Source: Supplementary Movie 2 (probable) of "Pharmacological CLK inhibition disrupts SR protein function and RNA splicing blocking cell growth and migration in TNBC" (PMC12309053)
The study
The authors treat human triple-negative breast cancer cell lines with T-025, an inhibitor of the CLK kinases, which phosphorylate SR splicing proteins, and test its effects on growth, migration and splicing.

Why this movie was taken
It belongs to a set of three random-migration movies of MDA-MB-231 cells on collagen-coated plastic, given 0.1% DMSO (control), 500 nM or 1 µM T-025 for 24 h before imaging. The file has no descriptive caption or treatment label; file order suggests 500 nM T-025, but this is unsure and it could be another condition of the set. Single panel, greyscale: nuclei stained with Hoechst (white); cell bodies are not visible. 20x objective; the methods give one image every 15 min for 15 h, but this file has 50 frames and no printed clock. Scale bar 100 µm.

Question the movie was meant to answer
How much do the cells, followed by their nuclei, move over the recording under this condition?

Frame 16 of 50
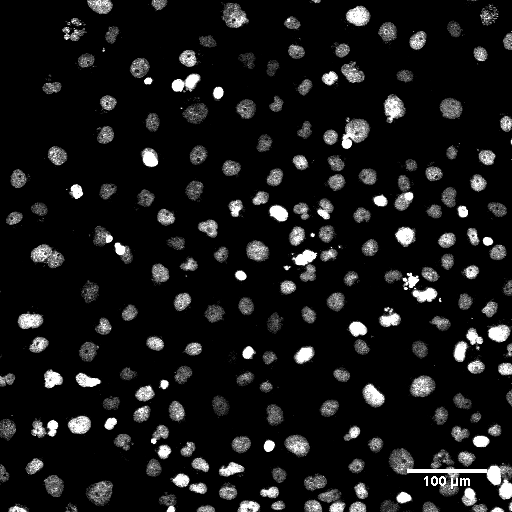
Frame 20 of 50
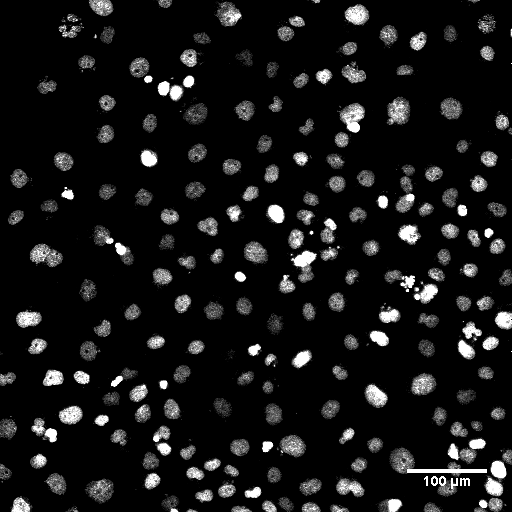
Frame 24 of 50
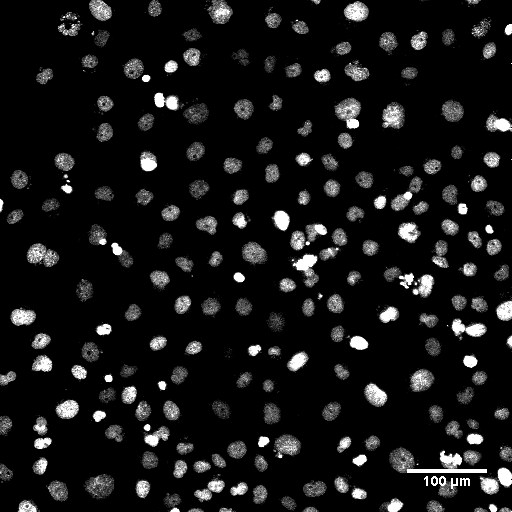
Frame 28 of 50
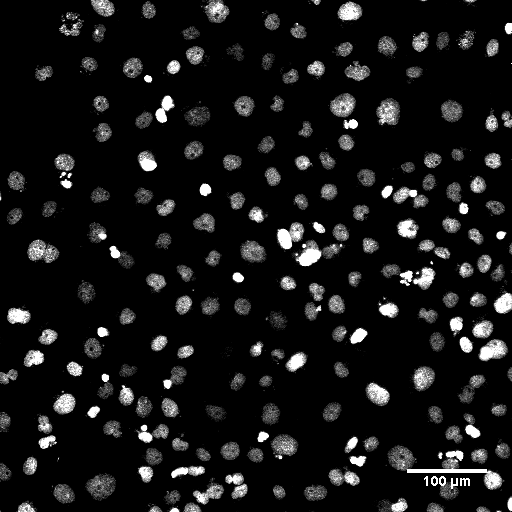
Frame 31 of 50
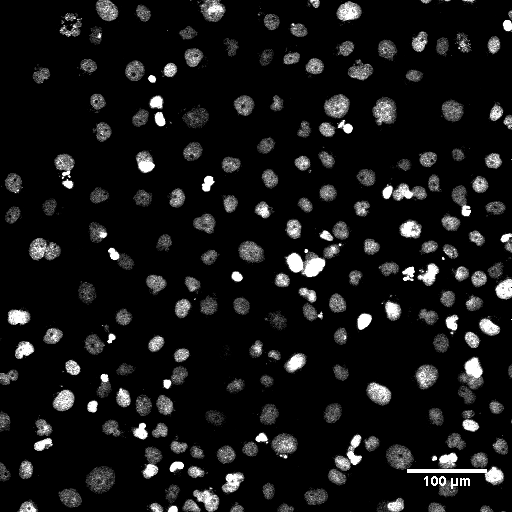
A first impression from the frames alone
A giant nucleus meets a condensed body, then moves back with that body in tow and becomes speckled and ringed by satellites. Seen: the giant nucleus shifts toward a compact bright body that is initially separate (about frames 13-28). It then moves back about 20 µm (about frames 33-50) while the body travels in the same direction and remains beside it. Small bright beads also lie around its rim from about frame 27, and its texture changes from fairly smooth to coarsely speckled. Another giant nucleus above centre also has small bright bodies alongside as it moves. Inference: large, probably polyploid cells may collect or drag dead-cell remnants. Alternatively the satellites are micronuclei shed by the giant itself, and the speckling is early chromatin damage or focus change.

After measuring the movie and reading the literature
Dying neighbour's remains join a large cancer cell
In one event in one movie of breast cancer cells (probably drug-treated), a nucleus shrinks into a dense ball, specks appear between it and an unusually large neighbouring nucleus, and ball and specks end up against the large nucleus and move with it, which fits capture of a dead neighbour's remains although uptake itself was not tested.

What cannot be shown comes first. Nothing in this movie marks membranes, death or the origin of DNA, so engulfment, apoptosis and the source of the specks are inferences. The full sequence was followed in one event and not searched for systematically in the other two movies.

Within that limit, the core observation is real. The "condensed body" appears to be a nucleus that condenses on camera: about 175 px until frame 12, then 107, 87 and 80 px over three frames, saturated and never dividing. The link between frames 12 and 13 is its weakest step. The nearby large nucleus, about twice the median area, drifts toward it. Faint specks appear in the gap at frames 18-19, and beads sit on the large nucleus's rim by 20-23. A second fragment appears in the gap at 31-32 and bridges the two by 35-37. The gap closes from 20 µm to zero.

From frames 30 to 47 the nucleus moves back about 30 µm and the body about 43 µm, closing on it. Their velocity correlation, 0.94, is reached by 0 of 20 control nuclei. Earlier windows show nothing unusual (-0.07 and 0.19), and across frames 20-50 one of 23 controls does as well. The late window was chosen after viewing.

Three parts of the first reading fail. The beads are a small group, not a ring. They shift about 120° around the rim, faster than the nucleus turns, while the body at first swings the opposite way; across other pairs satellites do not follow nuclear rotation. The speckling matches that of equally bright large nuclei as dye and saturation fade. The second giant offered as an example leaves its body behind.

Condensed bodies touching nuclei move with them more than distant ones do, in this movie (17 pairs) and MOESM10 (23 pairs); MOESM8 gave one pair. Carrying remnants is therefore not peculiar to this giant. Only 1 of 17 and 1 of 23 such pairs involve a giant, about or below their share of nuclei, although snapshot counts lean the other way.

The best explanation is capture of a dead neighbour's remains, engulfed (40%) or surface-bound (30%). The paper's displays of this assay, Fig. 2 and Suppl. Fig. 1, show speed and counts only. Engulfment of neighbours by treated breast cancer cells is already known (PMC9632905). What remains new is one unlabelled example under a probable CLK inhibitor.

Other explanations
Shares sum to 100% with the 40% for engulfment. (1) Surface adhesion or pushing without uptake, 30%: fits late contact and late coupling; at f21-30 the bead is almost still in the lab frame while the giant moves left, so early orbiting is partly relative motion. Against: beads keep a constant rim distance later. Not separable without a membrane label. (2) Micronuclei or fragments shed by the giant, 15%: beads lie at its rim and the drug raises aneuploidy; against, first specks are in the gap a few frames after the neighbour condensed and the giant's area is unchanged. (3) Living rounded or mitotic cell crawling beside it, 7%: against, saturated and 59-90 px for 36 frames with no division. (4) Chance neighbours in shared local motion, 8%: controls already correlate 0.32 on median, the f30-47 window was chosen after viewing, and 1 of 23 controls matches over f20-50. SEPARATE CLAIMS: speckling as chromatin damage is not supported. Giants as special collectors is unresolved: snapshots give 2.7 vs 1.29 bodies per 1000 px ring (main), 1.63 vs 1.10, 2.05 vs 1.33, but few giants are counted repeatedly; long-lived touching pairs involve giants in 1 of 17 and 1 of 23, while giants are 10.7% and 5.5% of tracked nuclei, so no enrichment.

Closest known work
Nearest opened: PMC9632905 (keyword passages a check, abstract): live imaging of senescent, chemotherapy-treated breast tumour cells engulfing neighbours. Same: treated breast cancer cells taking in neighbours. Different: labelled predator and prey, uptake demonstrated, doxorubicin. PMC7864402: adherent normal cells engulf added necrotic cells, rates highest in G2; fixed images. PMC3344932: fibroblasts engulf apoptotic carcinoma cells, remains delivered toward the nucleus. PMC11269155: review linking polyploid giant cancer cells and cannibalism. PMC5991599: T-025 causes apoptosis; the keyword search returned no engulfment passage. PMC2360754 (not opened, abstract): DNA transfer via apoptotic bodies. Left as new: only one unlabelled example in a CLK-inhibitor movie set, with fragments arriving before the main remnant.

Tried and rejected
Speckling as giant-specific: rejected. Rigid co-rotation of beads and nucleus: rejected; rates differ, and over all touching pairs satellite and axis slopes do not correlate (r -0.15, n 14; r -0.05, n 21). Second giant above centre as towing: rejected, the body is left behind at f27-33 and the fragment touches a smaller nucleus by f40. Giants as preferred carriers: not supported by tracked pairs. Discarded: first track that lost the giant; first co-motion test with 3 touching samples in the main movie. Not completed: axis-rotation control for MOESM8 (a check error). Not measurable: mass transfer from body to fragment, both saturated.

